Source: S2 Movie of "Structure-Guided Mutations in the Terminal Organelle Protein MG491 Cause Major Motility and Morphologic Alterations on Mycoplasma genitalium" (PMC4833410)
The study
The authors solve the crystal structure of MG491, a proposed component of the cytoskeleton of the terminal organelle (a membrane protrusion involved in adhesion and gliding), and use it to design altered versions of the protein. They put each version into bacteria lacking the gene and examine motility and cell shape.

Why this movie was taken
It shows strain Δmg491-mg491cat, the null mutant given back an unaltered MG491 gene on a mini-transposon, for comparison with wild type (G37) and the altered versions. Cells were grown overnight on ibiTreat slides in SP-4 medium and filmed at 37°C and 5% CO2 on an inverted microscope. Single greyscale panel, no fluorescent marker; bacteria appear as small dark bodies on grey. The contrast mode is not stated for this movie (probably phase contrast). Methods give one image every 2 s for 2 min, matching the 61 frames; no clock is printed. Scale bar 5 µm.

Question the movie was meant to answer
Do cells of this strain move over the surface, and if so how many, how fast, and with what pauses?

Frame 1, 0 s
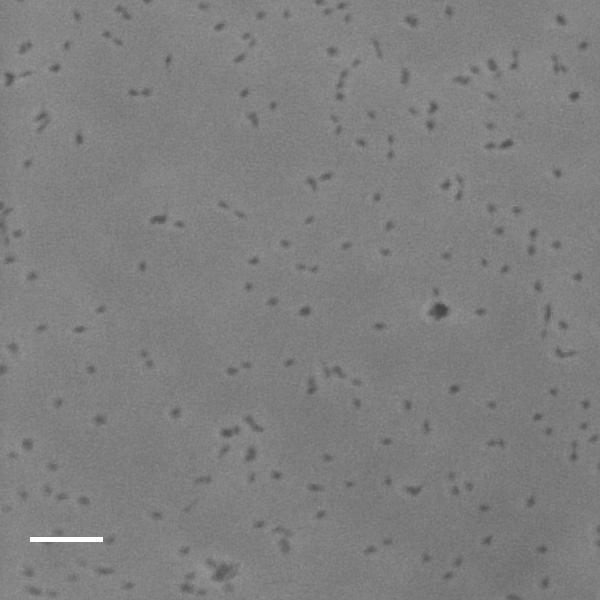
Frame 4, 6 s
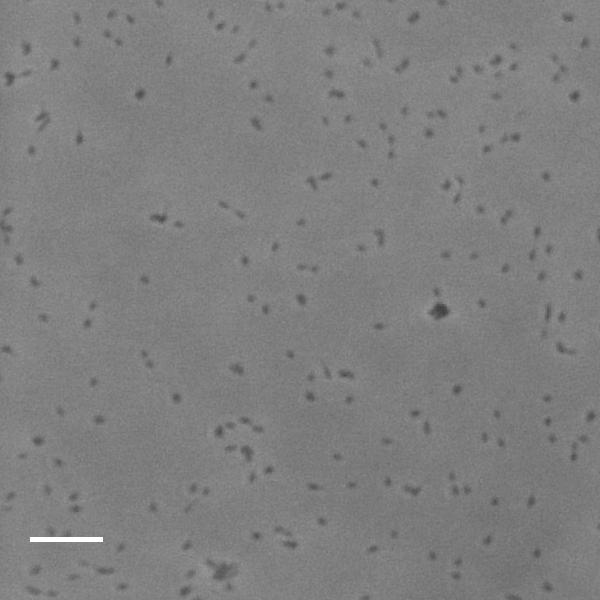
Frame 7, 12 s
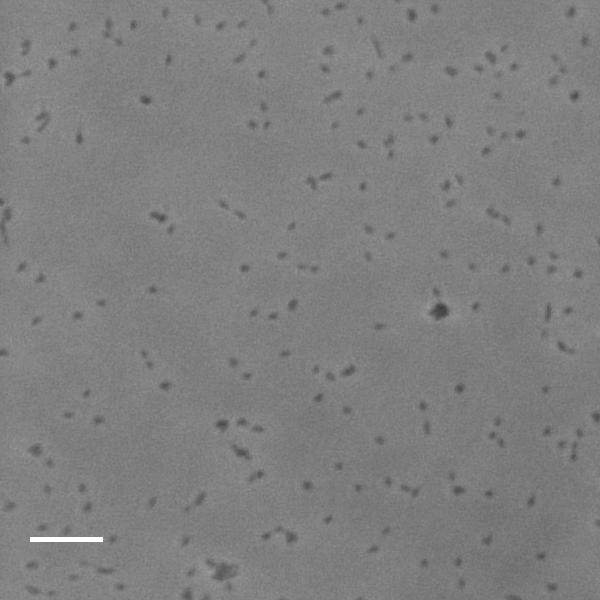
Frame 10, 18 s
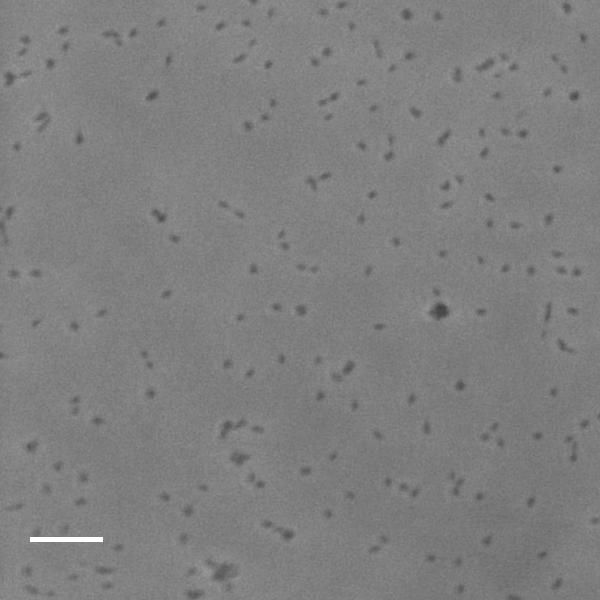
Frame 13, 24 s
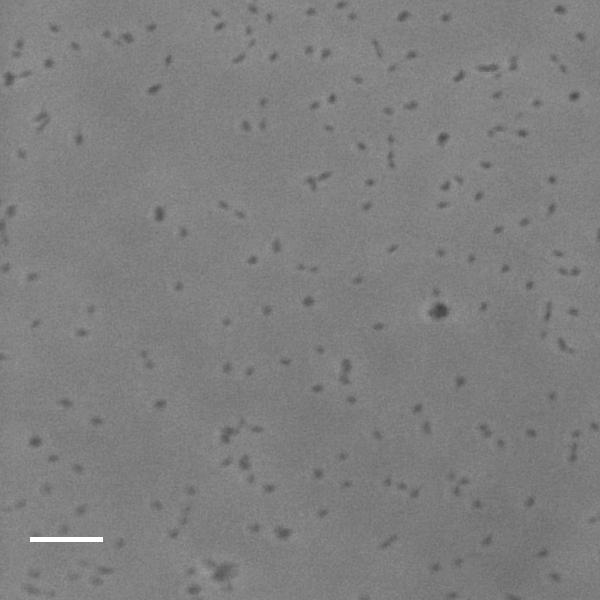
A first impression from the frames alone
A lone cell creeps steadily and almost straight for the whole movie, several times slower than normal gliders and without circling. Seen: this cell shifts a little the same way in nearly every sampled image. I read positions by eye from the close-up sheets. It covers about 1 µm in the first minute and 2.3 µm in the second, roughly 0.02 then 0.04 µm/s, against about 0.11 µm/s for a typical glider. The large clump and V-shaped group stay fixed, so this is not drift. Its path bends only gently. The notes sort cells into gliders, pausers and still bodies, and this fits none of them. Inference: it may be a partly engaged state, such as few active adhesins, a strong drag on the cell body, two organelles nearly in opposition, or weak organelle-to-body coupling, and it speeds up with time. A mover/non-mover threshold would probably count it as still for part of the movie, biasing the motile fraction and mean speed.

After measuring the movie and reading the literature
One bacterium creeps slowly and straight
Among about a hundred tracked bacteria, most of the moving ones gliding in tight circles, one ordinary-looking cell crept almost straight for two minutes at roughly a third to a quarter of normal speed; such slow, straight gliding is rare in normal strains but turns up repeatedly in a known slow mutant.

What is not shown comes first: the cause. No organelle or adhesin is visible, and only one cell is at issue.

Most moving Mycoplasma genitalium cells here glide in small circles. One lone cell above the large clump moves 3.1 µm along a 3.2 µm path in a single uninterrupted 61-frame track, after drift correction from still bodies. Its speed dips to about 0.01 µm/s near 50 s, peaks at 0.05 near 90 s, then eases. The first reader's distances are right; steady acceleration is not.

Is it stop-and-go at normal speed? No. Planted and simulated bursts at 0.05-0.085 µm/s almost never match its step scatter (at most 1.5% of runs). But the slowest stretch is close to noise: 16% of 10-s windows fall within the still-body range and no 20-s window does, so a stop of up to about 10 s remains possible, and slow modulation fits better than normal bursts.

How rare is it? Of 58 never-stopped cells (median 0.109 µm/s) it is the only one below 0.05, at 0.031; a slightly stricter limit would drop it. Wild type has 4 of 68 that slow, all turning. Slow and straight together: 1 of 99 here, 0 of 103 in wild type, 2 of 62 in F157A-F158A and 8 of 72 in ΔloopL2, the mutant published at 0.033 µm/s. Some mutant cases are elongated or touch others; one compact ΔloopL2 cell is a clean match for about 50 s. A second slow, straight cell in this movie moves in evident bursts, so the class may grade into pausers.

I favour a glider in the slow tail with weak propulsion (60%). A nascent second organelle is the best rival (25%): such cells are described as barely motile, and multiple organelles are most frequent in ΔloopL2. Few active adhesins is doubtful: low-adhesin T192 glides at normal speed, and F157A-F158A binds weakly yet averages 0.100 µm/s. Average MG491 and adhesin levels are normal in this strain.

The proposed counting bias is small, one of 114 tracked cells. The paper reports strain means and no individual tracks in what I read or viewed. The nearest other paper plots a wild-type velocity distribution I could not view. The observation holds, the mechanism is open, and it is one new case of known slow gliding.

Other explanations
(a) A nascent or opposed second organelle: 25%. For: cells with nascent organelles are called 'non-motile or barely motile' (PMC2759538); 5.5% of this strain and 26.2% of ΔloopL2 have multiple organelles, and ΔloopL2 is where slow-straight cells are common. Against: the cell is no longer than normal gliders (1.84 vs median 1.91 px), but a small organelle is unresolved. Needs an organelle tag; cannot be run. (b) Extra drag or an unseen thread: 10%. For: some slow-straight mutant cells are elongated or in chains. Against: nothing visible attached; no close cell keeps a fixed distance all through. (c) Few active adhesins: one possible cause within the main explanation. Against: mutant T192, low in P110/P140, glides at near-normal speed (0.142 vs 0.152 µm/s). For: ΔloopL2 binds red cells weakly and free sialyllactose slows M. pneumoniae; but F157A-F158A also binds weakly and averages 0.100 µm/s. (d) Normal-speed bursts with stops: under 3%; slow modulation or a brief stop remains open. (e) Drift, focus, flow or swapped identity: under 2%.

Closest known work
Nearest: PMC4833410 (source, opened): ΔloopL2 mean 0.033 µm/s. Same speed; differs: mutant average, no path shape. PMC2759538 (opened, text only): M. genitalium 2-min tracks and wild-type velocity distribution (Fig 4, which I could not view and which may contain such cells); mutants GDmg386 0.047, GDmg200 0.013 µm/s; nascent-organelle cells 'barely motile'. PMC4923136 (opened): review citing a 100-fold slower mutant and an MG217 deletion that alters gliding direction. PMC8498583 (opened): M. pneumoniae per-cell speed distributions; slowing when binding is reduced. PMC11984735 (opened): antibody slows moving cells. Left as new: one slow, straight, near-continuous track in a strain with unaltered MG491, and the uneven count of such tracks across these movies.

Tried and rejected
Smoothed path speed suggested 6 slow non-stop cells here and 11 in G37; largely smoothing of tight circles, cut to 1 and 4 by a noise-corrected speed. The count depends on the limit: 2 of 60 at 0.008, 1 of 58 at 0.010, 0 of 55 at 0.012 µm/s. My first draft said slow circlers turned 4-8 deg/s: that holds only loosely; G37 slow ones turned 5.3-7.6, the other movies range more widely. Organelle orientation was not resolvable. Focus-linked speed change rejected. Tracks of 46+ frames cover about half the cells and favour slow ones, so frequencies are rough. Two further straight slow tracks that did stop, (99, 419) here and (587, 24) in F157A-F158A, were not counted.

